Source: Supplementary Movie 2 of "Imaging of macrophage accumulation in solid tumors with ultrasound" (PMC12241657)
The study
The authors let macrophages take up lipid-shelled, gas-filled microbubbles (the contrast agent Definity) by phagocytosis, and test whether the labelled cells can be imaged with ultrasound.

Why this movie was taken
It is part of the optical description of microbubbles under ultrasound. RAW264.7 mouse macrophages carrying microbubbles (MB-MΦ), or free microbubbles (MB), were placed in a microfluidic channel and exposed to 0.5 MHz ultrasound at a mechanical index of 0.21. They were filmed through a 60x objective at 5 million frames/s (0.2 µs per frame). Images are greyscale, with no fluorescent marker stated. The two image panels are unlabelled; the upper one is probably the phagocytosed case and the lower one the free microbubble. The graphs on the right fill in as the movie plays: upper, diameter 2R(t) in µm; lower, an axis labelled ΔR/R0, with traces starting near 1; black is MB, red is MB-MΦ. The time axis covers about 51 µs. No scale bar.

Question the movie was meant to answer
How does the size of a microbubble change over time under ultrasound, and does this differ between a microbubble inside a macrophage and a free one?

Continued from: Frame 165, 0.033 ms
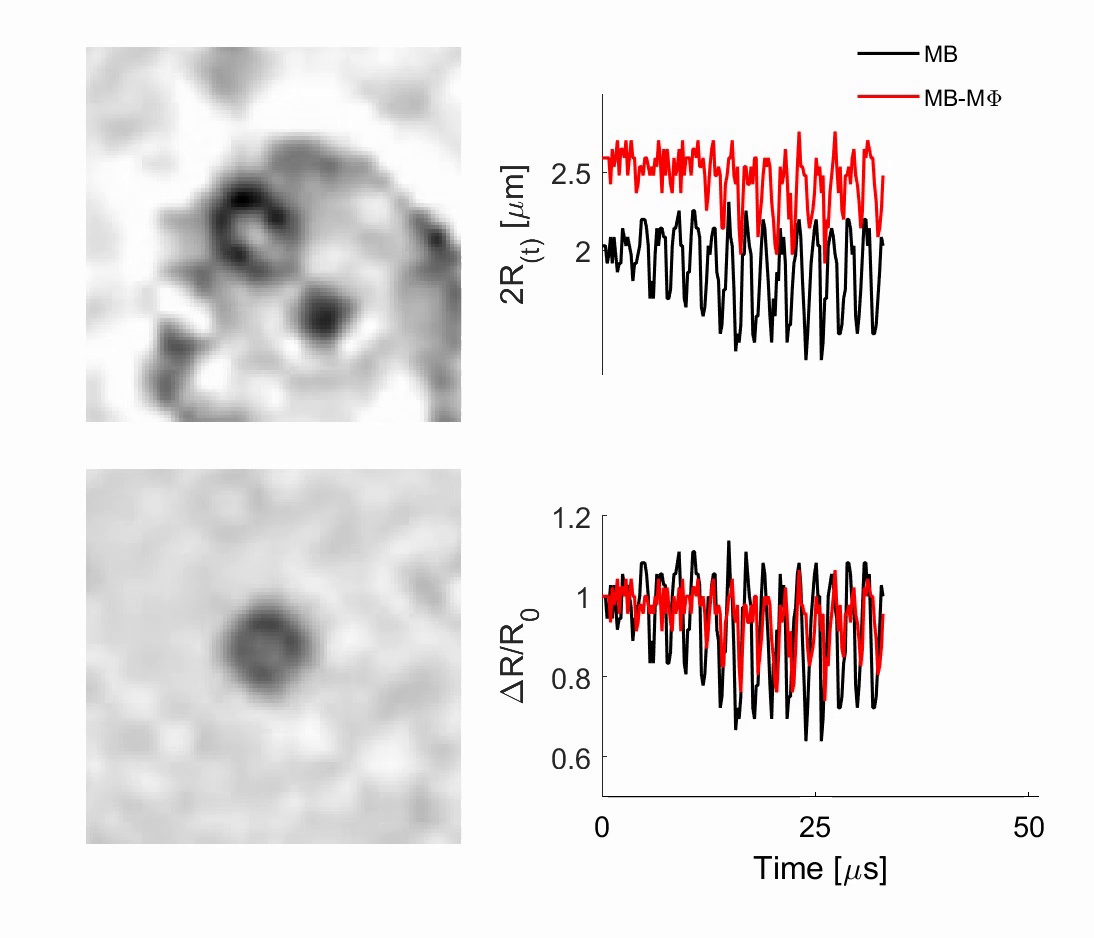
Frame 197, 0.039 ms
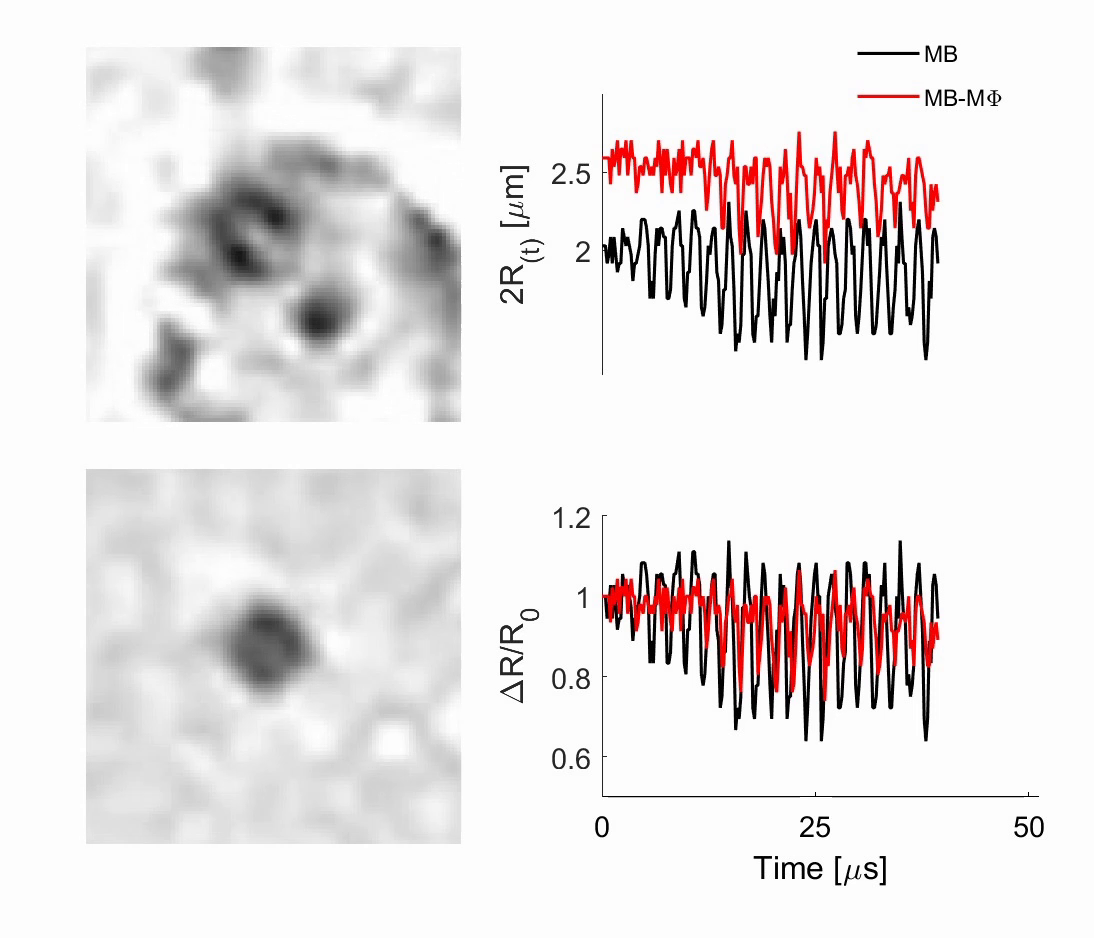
The free bubble compresses fully again while the bubble in the macrophage does not, so the gap between them has widened. MB troughs pass from about 0.72 and 0.75 to 0.64 of starting diameter near 38 µs (about 74% of gas volume lost), and one peak reaches about 1.13, so the driving pressure has probably recovered from its dip.

MB-MΦ bottoms at only about 0.83 in each of the last three cycles, at most about 45% volume loss, and its peaks lie near 0.95–1.0, below earlier ones. Resistance from cytoplasm and phagosome membrane would fit this smaller swing, but it does not explain why the same cell allowed 0.74 a few cycles ago. Slight gas or shell loss could lower the peaks, but a return to about 1.0 near 37 µs argues against substantial shrinkage. Uneven ring contrast could also bias the measured diameter.

The engulfed bubble still keeps the 2 µs rhythm: its ring closes near 38 µs and reopens by 39 µs, while the macrophage margin stays intact, with no visible bubble expulsion.

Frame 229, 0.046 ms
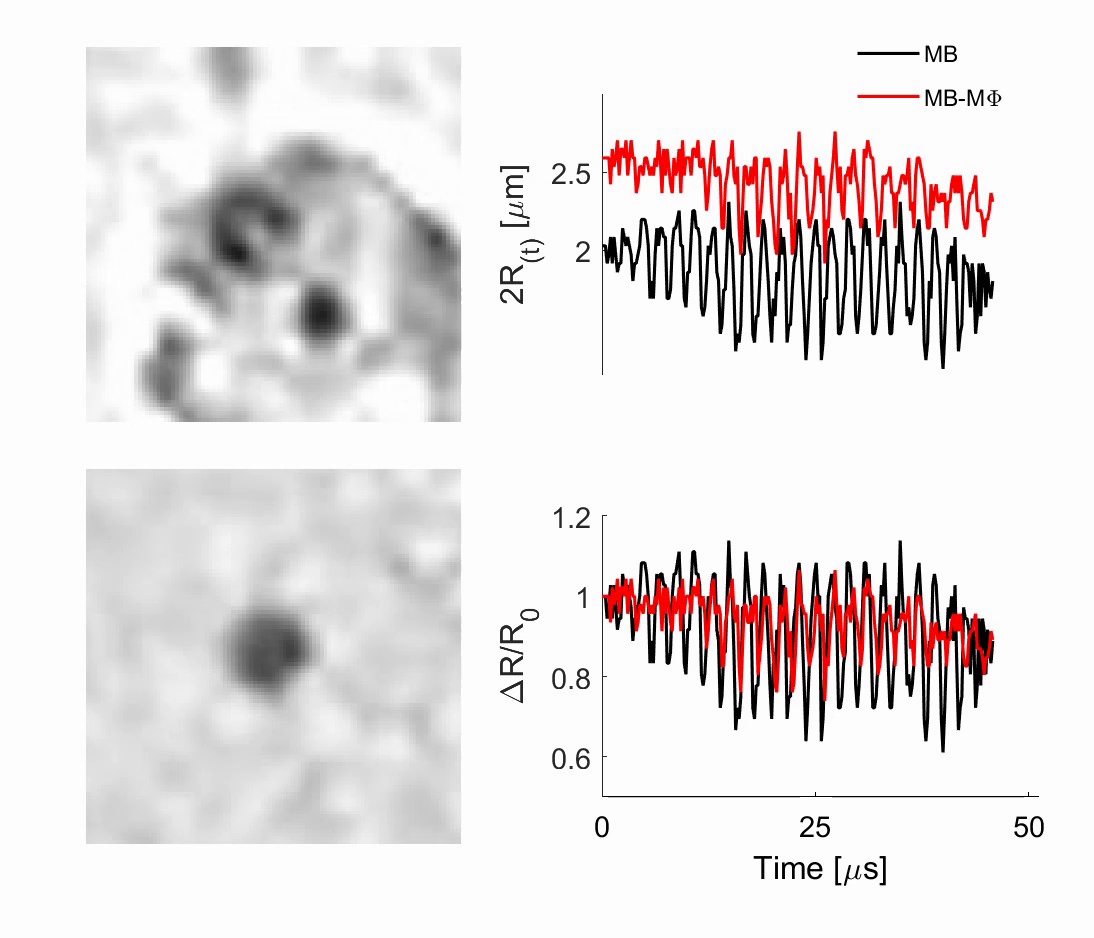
The ultrasound pulse is probably ending: the free bubble's swing collapses within about two cycles, as expected of a bubble driven well below resonance and damped by liquid and shell. MB reaches its deepest trough yet near 40 µs, 0.61 of starting diameter (about 77% of gas volume lost), then 0.67 and roughly 0.72, before falling into small, irregular fluctuations around 0.8–0.95. MB-MΦ has a smaller swing but does not stop earlier: it still dips to 0.81–0.83 near 40.5, 42.5 and 44.5 µs, between peaks near 0.95, and then loses its rhythm. Both bubbles thus stay coupled to the sound until nearly the same time, about 44 µs.

Neither plotted diameter has returned to its starting value, and both sit near 0.88–0.9. For the free bubble this probably does not mean lost gas, because its visible outline is as wide as at the start; its centre has turned paler, so a change of focus may be lowering the measured size. For the engulfed bubble, incomplete recoil remains possible.

The ring remains visible and the macrophage margin stays continuous, so the cell still holds its bubble without visible damage.

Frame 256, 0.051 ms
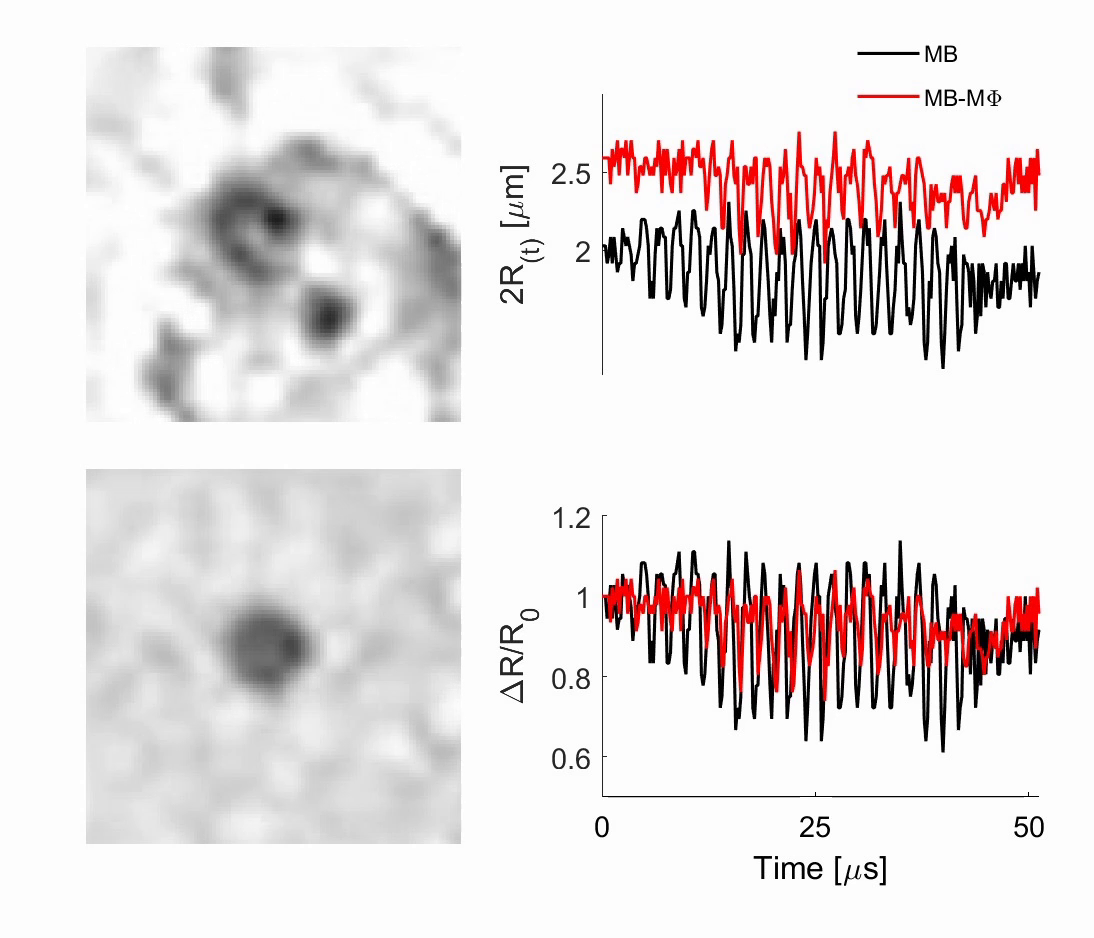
The bubble inside the macrophage has recovered to nearly its starting size now that the driving has stopped, so compression inside the phagosome was largely reversible. MB-MΦ climbs from about 0.81 near 45 µs to between 0.92 and 1.02, about 0.95 or 2.5 µm on average. The plotted MB diameter fluctuates irregularly around 0.9, but the free bubble's outline matches its width before the pulse to within a few percent, with a paler centre. Lasting gas loss is therefore not supported for either bubble, and the 0.2 µm difference is near the optical limit.

The engulfed bubble's recovery takes about 2–3 µs from its last driven dip, little more than one drive cycle. Viscous recoil of cytoplasm or re-spreading of shell lipid could explain it, but uneven ring contrast may have lowered the earlier readings.

Over the whole pulse, the free bubble ranged from about 0.61 to 1.13 and the engulfed one from 0.74 to 1.06, so both shrank far more than they grew. The macrophage probably damps its bubble without silencing it, though size differs and each case is one bubble. The ring persists within an unbroken cell margin, so the cell visibly retains its bubble.

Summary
A macrophage that has phagocytosed a microbubble carries a compressible gas core. Over 51 µs, too short for active cell responses, the lipid shell, phagosome membrane and cytoplasm can resist its motion only passively. The free bubble starts near 2.0 µm across and the engulfed one near 2.6 µm. The free bubble follows the 2 µs drive period from about 4–6 µs, and its swing grows until about 16 µs. The engulfed bubble's ring pulses at that period from about 8 µs, its plotted diameter only from about 12 µs, with about half the relative swing and a delay of about 0.4 µs. Both shrink far more than they expand. Shell buckling is one proposed reason, although fluorescence imaging of lipid shells found no direct link between visible lipid folding and such compression-only motion [PMC5501608]. The deepest troughs are 0.74 of starting diameter near 26 µs in the macrophage (about 60% of gas volume lost) and 0.61 near 40 µs in the free bubble (about 77%). Both keep the drive rhythm until about 44 µs. By 51 µs the engulfed bubble is back near its starting size, within an unbroken cell margin. The free bubble is plotted near 0.9, but its outline is as wide as at the start.

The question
The movie answers this partly. It shows clearly that both bubbles change size at the drive period: the trace at 0.007 ms shows the free bubble starting, and by 0.020 ms both oscillate. The engulfed bubble moves less, spanning about 0.74–1.06 of its starting diameter against 0.61–1.13, with the contrast plain at 0.039 ms and the whole course at 0.051 ms. It is not alone in being compression-only: by the usual criterion (expansion less than half of compression) [PMC5501608], the free bubble qualifies as well. The movie does not show that the macrophage causes the difference. Each case is one bubble, the engulfed one is larger, the recordings may not share timing, and uneven cytoplasmic contrast adds error near the optical limit. Damping by the cell is therefore probable, not demonstrated.

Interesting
First, the engulfed bubble's swing is both halved and late by about a fifth of a cycle. One viscous load could do both: by my rough estimate, surroundings some tens of times more viscous than water would suffice, which is plausible for cytoplasm. Confidence is low to moderate, since size differs and timing may not be shared. Filming size-matched bubbles inside and outside cells in one field, with and without actin disruption, would test it.

Second, compression looks reversible in both bubbles. The engulfed one regains its size within about 2–3 µs, and the free one's outline returns despite its lower plotted value, so the movie gives no good evidence that the phagosome protects against gas loss. Confidence is moderate for no large loss; sizing many bubbles for seconds after repeated pulses would test it.

Third, strain seems to stay close to the bubble. The margin shows no matching pulsation even as the bubble loses over half its gas volume. In another cell type, deformation beside an oscillating bubble likewise reached 800 nm but fell to noise over most of the cell [PMC10565720]. Meanwhile a round inclusion beside the ring becomes about 13% smaller during the pulse without pulsating, while another inclusion hardly changes. It may be slowly pushed out of focus, or may be something that deflates. I am fairly confident of the slow change, not of its cause. Tracking fluorescent granules and phagosome membrane around the bubble, plus a membrane-permeability dye and later viability checks, would test local strain and damage.

